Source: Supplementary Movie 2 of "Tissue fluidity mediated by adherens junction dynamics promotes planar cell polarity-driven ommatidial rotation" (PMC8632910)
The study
The authors film living Drosophila pupal eyes while ommatidial clusters (groups of photoreceptors, R-cells) turn within the epithelium, and ask what moves them and what role the surrounding interommatidial cells (ICs) play.

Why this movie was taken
It is the control analysis of one row 1 pre-cluster and its ICs. E-cadherin::GFP (white) marks adherens junctions, so cell outlines are seen. Images are confocal projections, one every 10 min; the clock (h:min) runs 00:00 to 05:30. No scale bar is visible. Four panels show the same field. Top left, "Ommatidia cluster": segmented outlines green, photoreceptor cluster cells red. Bottom left, "Cell division/delamination": ICs scored as dividing are green, those scored as delaminating yellow (these may also divide first). Top middle, "Neighbor Exchange": selected ICs in arbitrary colours. Right, "Cell trajectories", enlarged: white segmentation lines; each dot is an IC's current centroid, its line the path so far. The grey shading there is not explained.

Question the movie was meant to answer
How do the pre-cluster's orientation, apical area and membership change over time, and what do the neighbouring cells do meanwhile?

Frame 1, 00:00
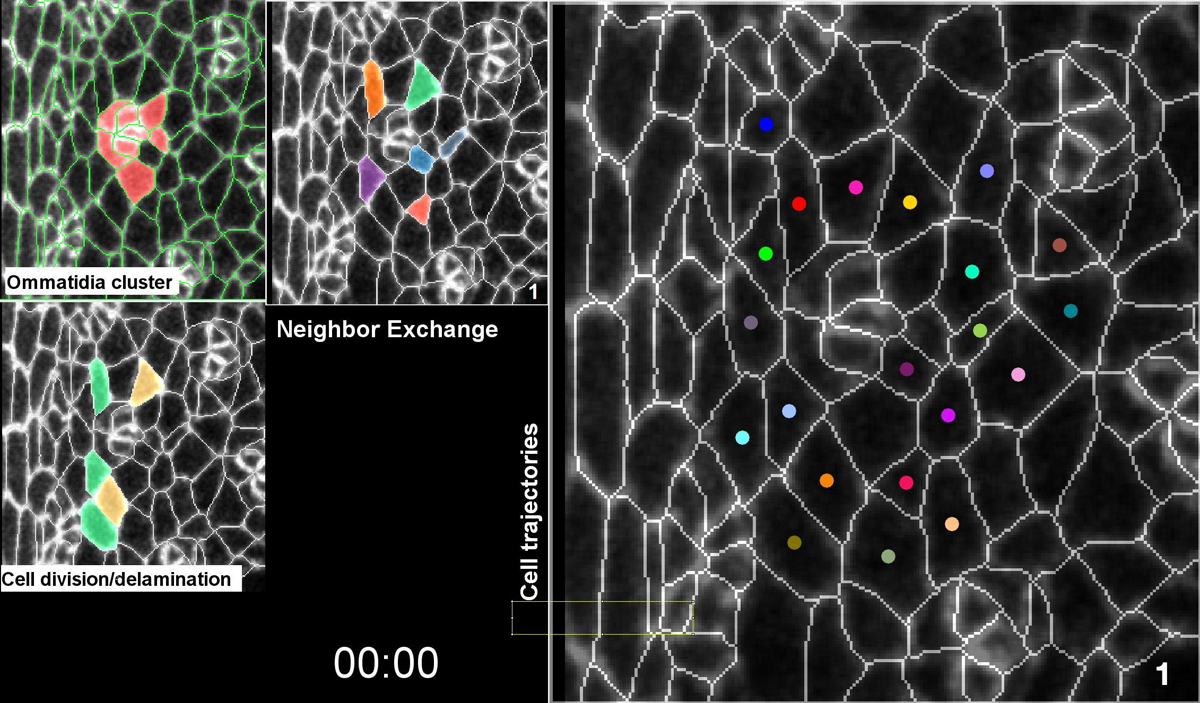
The developing fly eye is an epithelium in which photoreceptor clusters assemble just behind the morphogenetic furrow and then turn, ultimately by about 90°, in opposite directions in the dorsal and ventral halves. Planar polarity signalling through R3/R4 sets the direction. How the force is generated and shared is less clear, because E-cadherin junctions tie each cluster to the interommatidial cells (ICs) around it. The cluster could turn itself, the ICs could push or flow around it, or both. Tracking the ICs addresses this while also recording divisions, delaminations and neighbour swaps, all of which can remodel a junctional network.

At the start, five cells already form a pre-cluster: three small apices joined by strong E-cadherin, probably R2, R8 and R5 in a line roughly parallel to the furrow, with two crescent-shaped cells, probably R3 and R4, on their furrow side. Three other cells assigned to the cluster still have broad, IC-like apices, one at each end and one on the side away from the furrow. They sit where R1, R6 and R7 are known to be added (PMC3160325), but they do not yet close round the core: an unassigned IC still touches it between two of them. IC trajectories have no length yet, and those marked for division or delamination remain intact, since these labels anticipate later fates.

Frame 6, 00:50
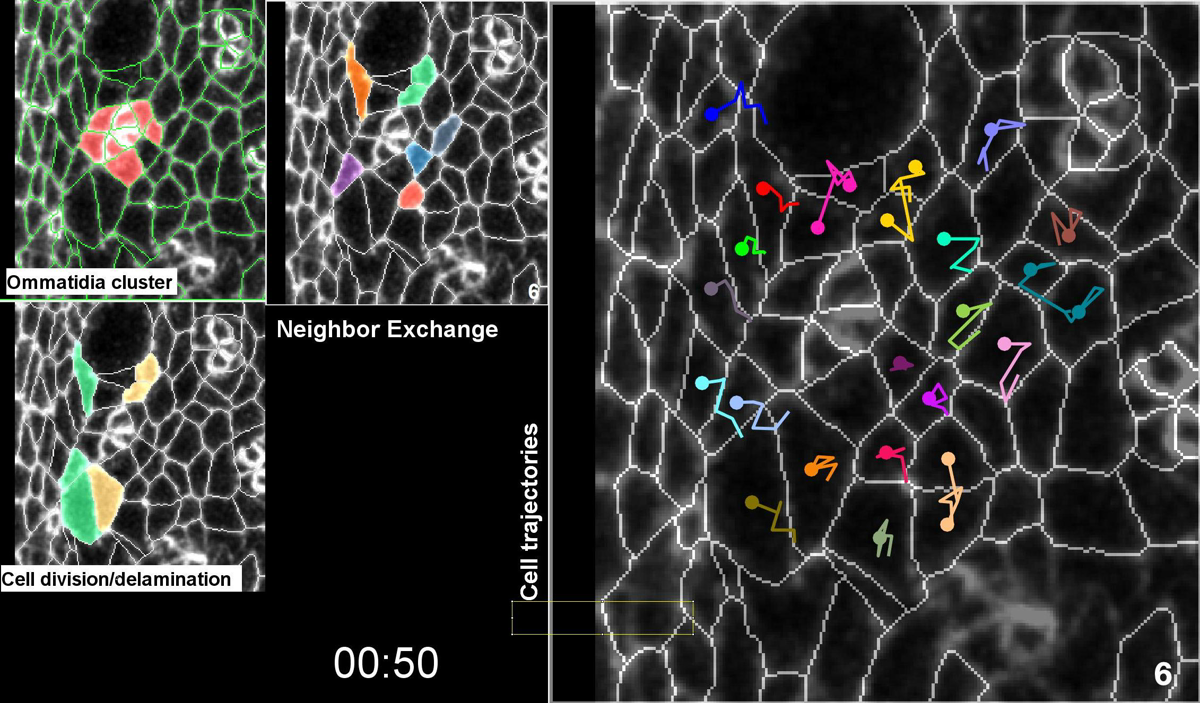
The ICs are now dividing in quick succession around the cluster, probably the second mitotic wave, which in fly eyes follows the furrow and supplies cells for the later R-cells and the lattice. Four tracked ICs round up, expand their apices several-fold, and split within about 10 min. One divides on the side away from the furrow by 00:20, then one beside the cluster by 00:40 and two more by 00:50, when another nearby cell is rounded. One of these was scored to delaminate, so here division comes first. Rounding probably reflects cortical tension and osmotic swelling.

These divisions deform the neighbours: an IC is squeezed to a strip beside a rounded cell, then widens once that cell divides, and the cluster's edge flattens against it. The cluster loses about a tenth of its apical area, and the lines joining its paired R-cells tilt about 15° clockwise as viewed. That is more likely passive skewing by the rounded cells than the start of rotation, since it comes as they press on the cluster. IC paths are short and jagged, partly a shared shift from tissue movement or image alignment, with no obvious flow around the cluster yet.

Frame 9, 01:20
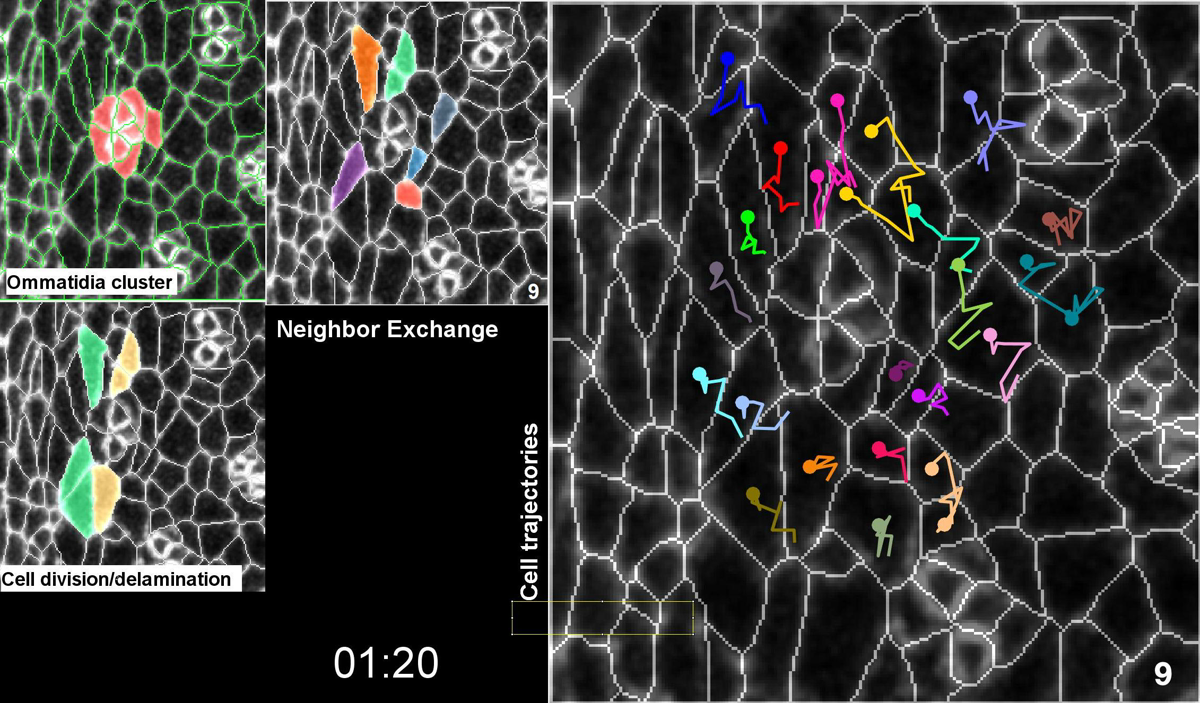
The wave of IC division around the cluster pauses, and the local network recoils from the last division. The large rounded cell near one end of the cluster is replaced by several ordinary-sized apices by 01:00, most likely because it divided. The ICs it had flattened then spring outward and lengthen into its space. Their paths are the longest here, while ICs at the cluster's opposite end barely move. This looks like release of compression rather than circulation around the cluster.

Two ICs on either side of a divided cell draw closer as its daughters narrow to thin strips between them, which may precede a neighbour exchange. No tracked IC divides anew, and no cell marked for delamination has left.

The cluster is taking in its next members. The broad cell at one end, probably R1 or R6, loses about 40% of its apex and curves against the core, while its counterpart at the other end becomes a crescent along the opposite side. The IC that touched the core between the broad cells is being squeezed to a sliver. Adhesion and junctional contraction probably drive this. The paired R-cells' axes swing back about 13°, close to their direction at 00:00, as expected if the mitotic cell had skewed the cluster and then released it.

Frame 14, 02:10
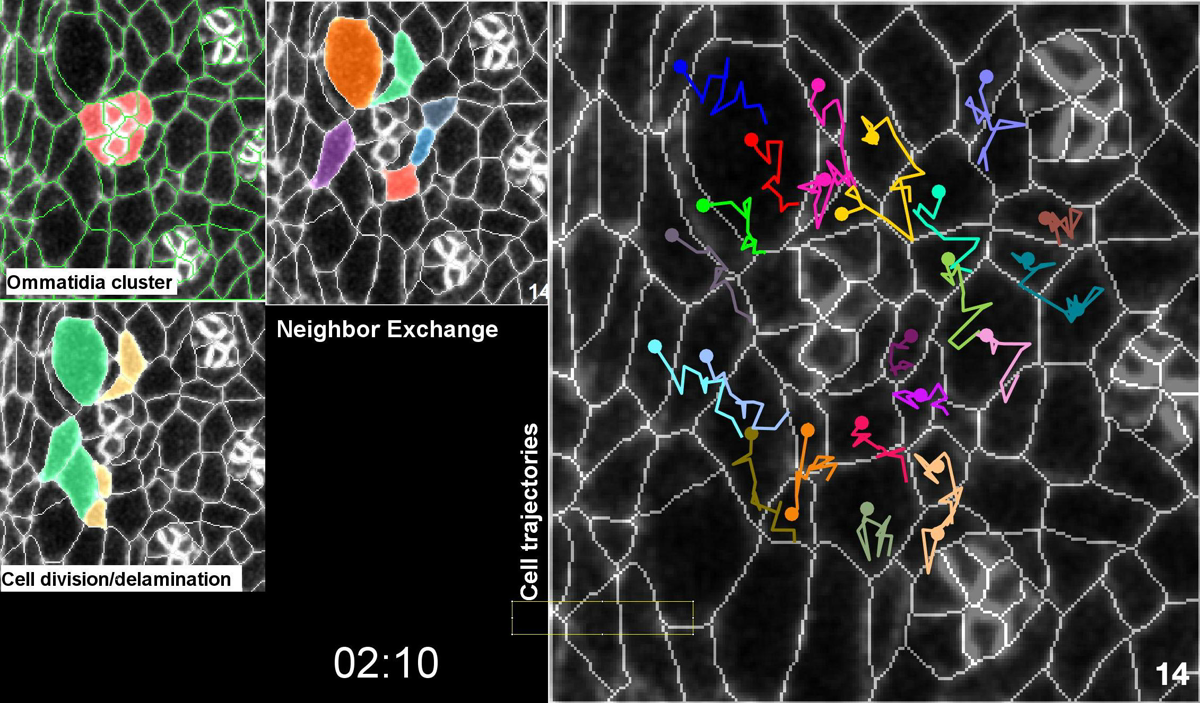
The second mitotic wave resumes after its pause, again loading the cluster from both ends. An IC near one end swells and rounds at 01:50 and is two cells by 02:00. It was scored for delamination, so division comes first again. Its daughters keep small apices at 02:10 while neighbouring ICs widen, perhaps an early sign that they will lose apical surface, but neither has left. At 02:10 an IC at the opposite end has ballooned, bending its neighbours around it and displacing several toward the furrow side. These path jumps look like pushing by a mitotic cell, not flow around the cluster.

Beside the cluster, away from the furrow, two ICs separated at 01:20 make contact by about 01:40 and keep it. This fits a neighbour exchange. One of them is the IC that had touched the core; it is now displaced to the cluster's edge as the new members close over its place.

The cluster gains its R1/R6 pair, which the movie's legend dates to 01:30: the cells at both ends now hug the core as narrow crescents. It also begins to rotate. The lines joining three separate R-cell pairs turn together by about 17° counter-clockwise as viewed, most of it between 01:30 and 01:50. Agreement between inner and outer pairs is hard to explain by change of outline alone. The early turn coincides with a cell rounding against the cluster, so pushing may contribute.

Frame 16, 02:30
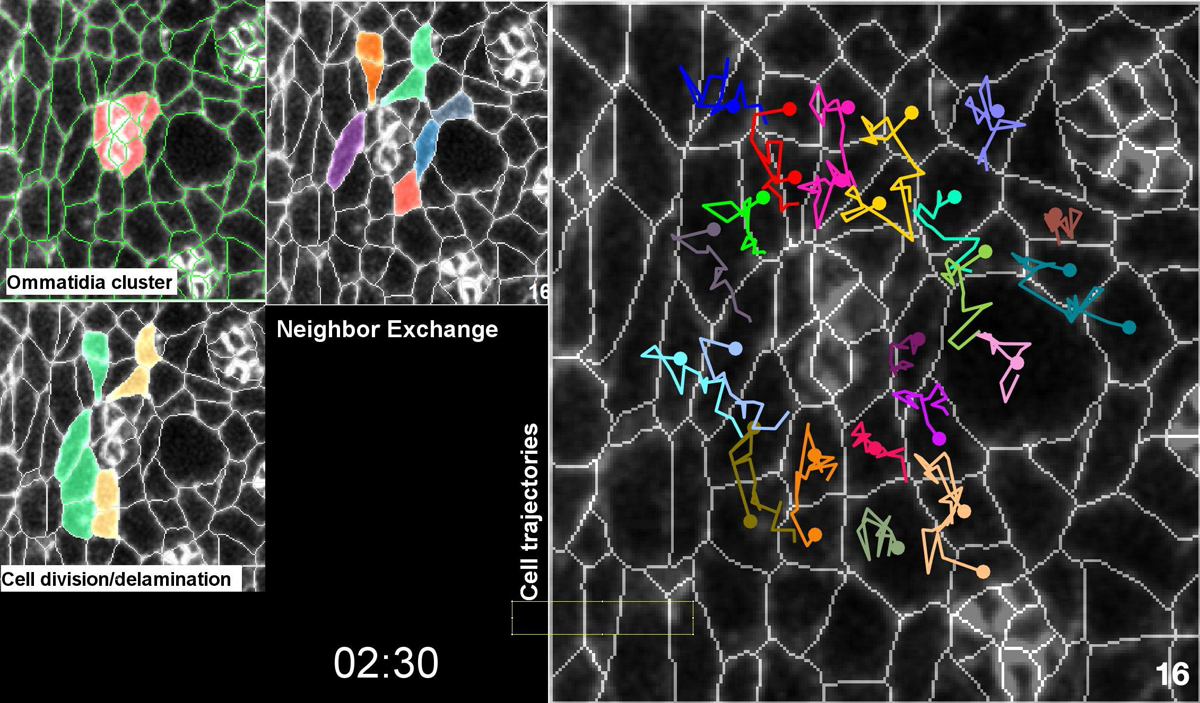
The second mitotic wave now peaks around the cluster, with divisions overlapping on several sides. The IC that had ballooned at one end is two small apices by 02:20, just as another swells on the furrow side near the opposite end; that one splits by 02:30. Beside the cluster, away from the furrow, a further IC rounds up by 02:20 and is still undivided.

The furrow-side ICs displaced at 02:10 come back, so their paths double over themselves. Such reversal suggests a largely elastic response to mitotic pushing, though some shift is shared across the field. The two daughters scored to delaminate widen again, so their small apices at 02:10 were more likely crowding or slow post-mitotic recovery than early delamination.

The R-cell cluster narrows and lengthens parallel to the furrow, perhaps squeezed by the rounded IC, with R-cell contraction as an alternative. Its R-cell axes slip back by about 8°, so the turn gained earlier is not advancing here. A small backward step while the cluster is being flattened looks like deformation laid over rotation, rather than a change in the direction of rotation.

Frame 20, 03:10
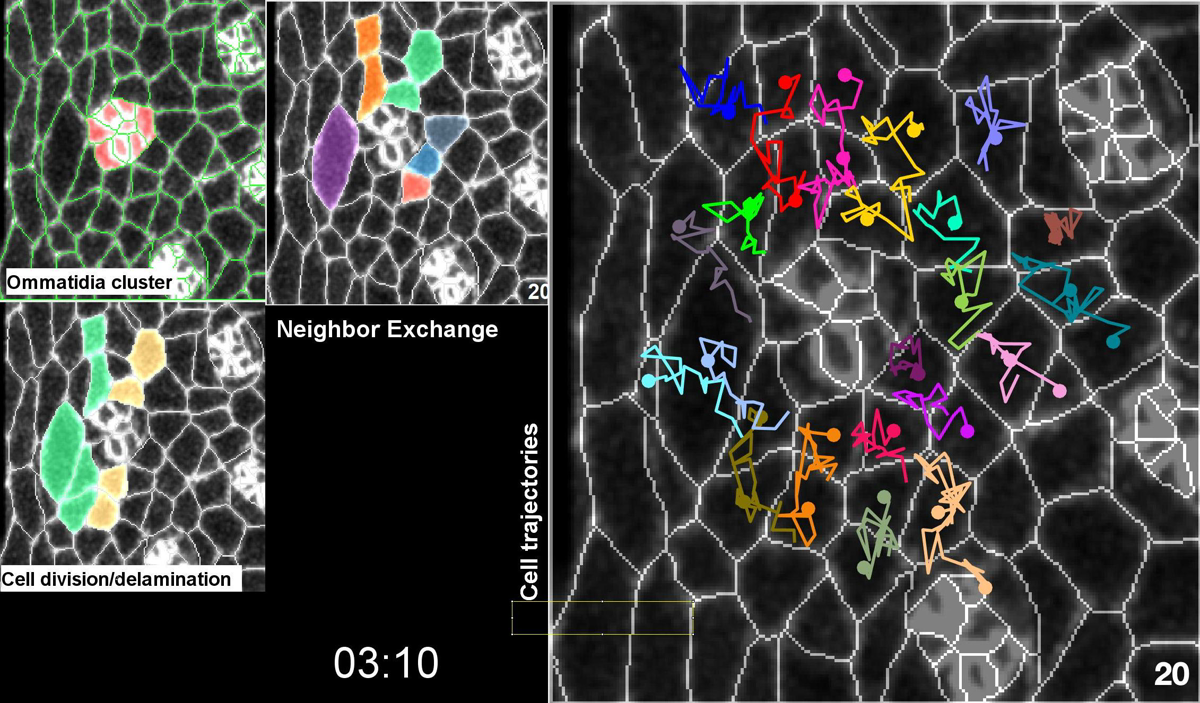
Mitotic pressure now moves around the cluster in sequence, and the cluster's shape follows it. The rounded IC on the side away from the furrow divides by 02:40; the bowed IC it had pinned against the cluster becomes blocky, and the cluster immediately rounds up. That supports squeezing as the cause of its earlier lengthening. By 02:50 an IC at one end of the cluster has ballooned. It flattens the IC between itself and the cluster and narrows a pair scored to delaminate; all three widen again once it divides by 03:00. This narrowing is therefore mostly reversible compression, and neither cell of that pair has left.

At 03:10 an IC on the furrow side, scored to divide, swells beside the cluster, probably entering mitosis.

The cluster resumes its counter-clockwise turn. Its paired R-cell axes recover the lost 8° as soon as the rounded IC divides, then gain about 9° more by 03:10. The R-cells form a compact rosette: the R1/R6 cells stay narrow, and the last broad cell, probably the R7 precursor, settles between them against the small middle cell, probably R8. The turn continues after the rounded ICs have split, so the cluster is not moved only by whichever IC is in mitosis.

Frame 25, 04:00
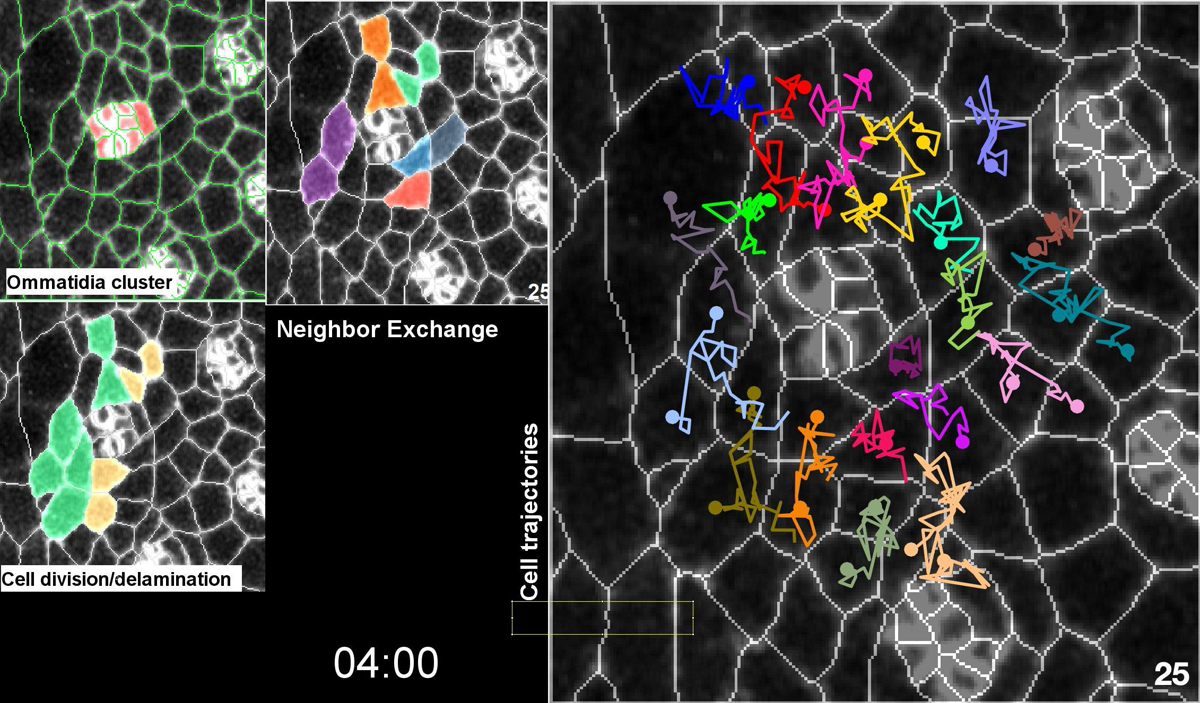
The IC that was swelling beside the cluster completes mitosis, and the tissue around it then settles. It is bent and constricted at 03:20 and is two cells by 03:30, stacked parallel to the furrow. The mother was already elongated that way, so its spindle probably followed the long axis, as in many epithelia. The sudden long step in its path is the new daughter's centroid, not IC migration. One furrow-side track also ends at 03:30 with no visible extrusion, so it does not count as delamination.

The pair scored to delaminate near one end loses apical area, most clearly at 04:00, while a dividing-class daughter beside it broadens against the cluster. This could be early constriction before exit, but that pair has narrowed and recovered before. At 04:00 a furrow-side IC has a hugely enlarged apex, perhaps entering mitosis.

The cluster is now a closed rosette of eight cells, with the probable R7 joined between the R1/R6 cells; the movie's legend dates this to 03:20. Rotation pauses while it tightens: the R-cell axes stay within a degree or two of their 03:10 direction, yet apical area falls by about a fifth. Constriction and turning can therefore proceed separately. The inner junctions meet in a cross-like pattern, probably through continued remodelling.

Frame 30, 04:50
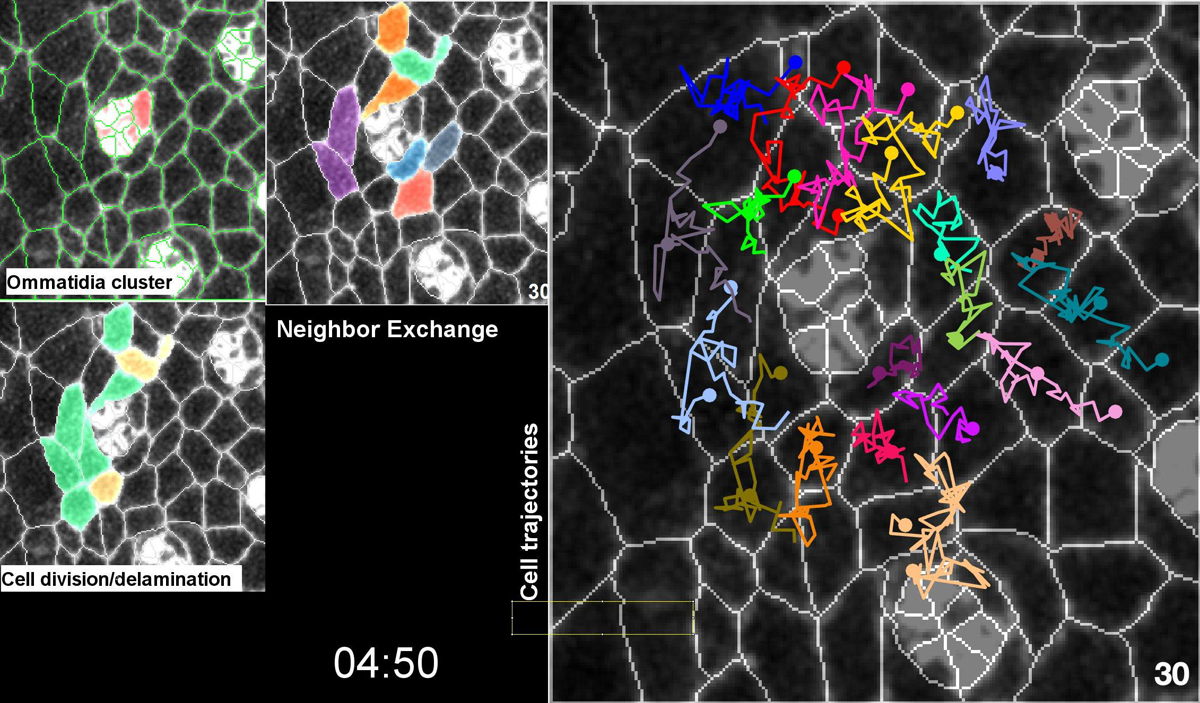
The epithelium now loses ICs as well as adding them. At the opposite end of the cluster from the pair flagged at 04:00, one of two ICs scored to delaminate contracts from 04:10, has a tiny apex at 04:20, and is gone by 04:40. Its sister stays. Beside it an unscored pair of post-mitotic ICs shrinks too; the last of them is a bright E-cadherin remnant at 04:30 and is gone by 04:40. Near the 04:00 pair another unscored daughter narrows from 04:10 and is gone soon after 04:30. These persistent losses fit delamination, probably by actomyosin constriction, although exit below the junctions is not visible. One member of the 04:00 pair re-expands, then shrinks to a sliver from 04:40.

That member's sister widens and, by 04:40, inserts between two daughters scored as dividing that were touching at 04:00. The swap starts before the sliver forms, but the unscored daughter vanishes next to it at the same time, so cell loss may still have helped.

The furrow-side IC enlarged at 04:00 divided by 04:10: its apex shrinks and its track forks. Within the cluster, the furrow-side cells, probably R3/R4, lose roughly a third of their apices, while the probable R7 first broadens. The R-cell axes show no lasting turn, so the tilt of the oval mostly reflects this uneven constriction.

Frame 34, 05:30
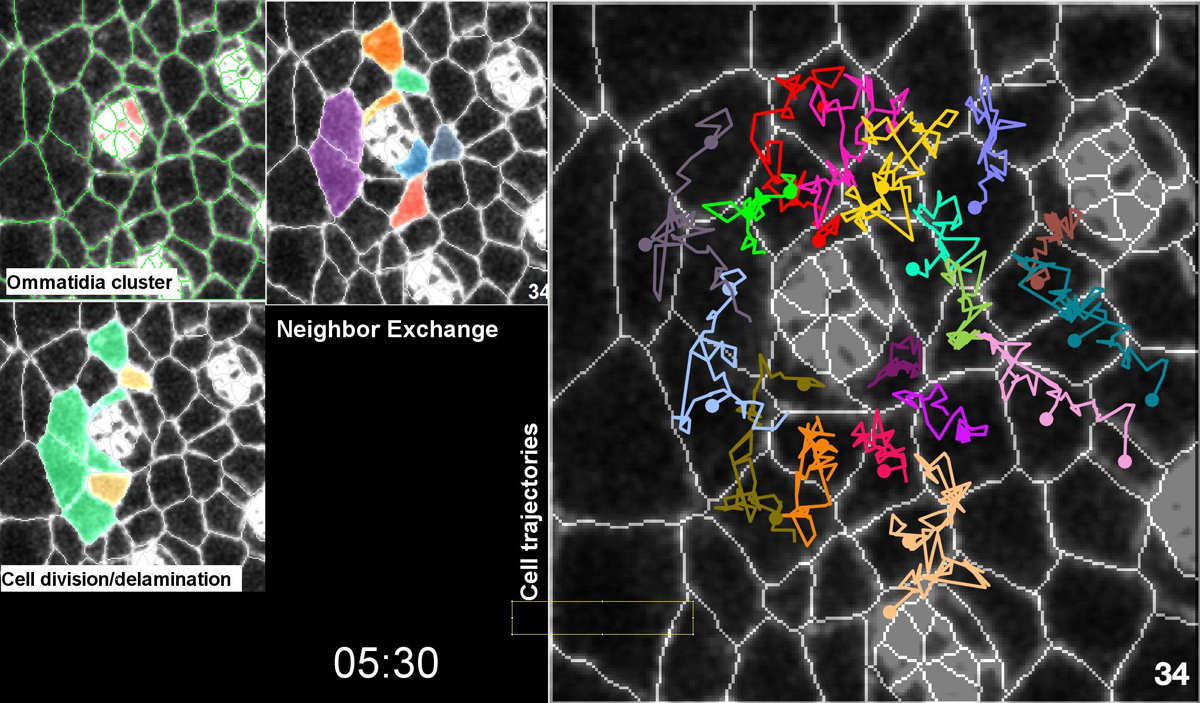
The epithelium keeps losing ICs. The sliver left by one of the flagged pair is no longer tracked at 05:10, and neighbours meet where it had been, with no gap. This fits delamination with junctions resealing around the exit, though the cell body cannot be followed basally. Its sister remains wedged between the two daughters, so that neighbour exchange holds. An undivided, unscored IC beyond them leaves the same way: it is already small at 04:50, a thin strip at 05:00 and gone at 05:10.

No tracked IC divides. The furrow-side ICs broaden, while the daughter at the cluster's edge thins to a strip. The last broad R-cell, probably R7, loses about a third of its apex, and the whole rosette about a sixth.

The cluster turns again. Its paired R-cell axes advance about 15° counter-clockwise by 05:10 and hold there to 05:30, with no mitotic cell pressing on it. They now lie about 40° from their 00:00 direction, near the 45° of the first phase of rotation known in eye discs (PMC6731590). The line joining two neighbouring clusters has meanwhile turned about 10° the other way, so the tissue does not carry the cluster round. The ICs do not follow either: most have shifted slightly clockwise around it, like the tissue. The cluster has therefore turned relative to the cells it adheres to.

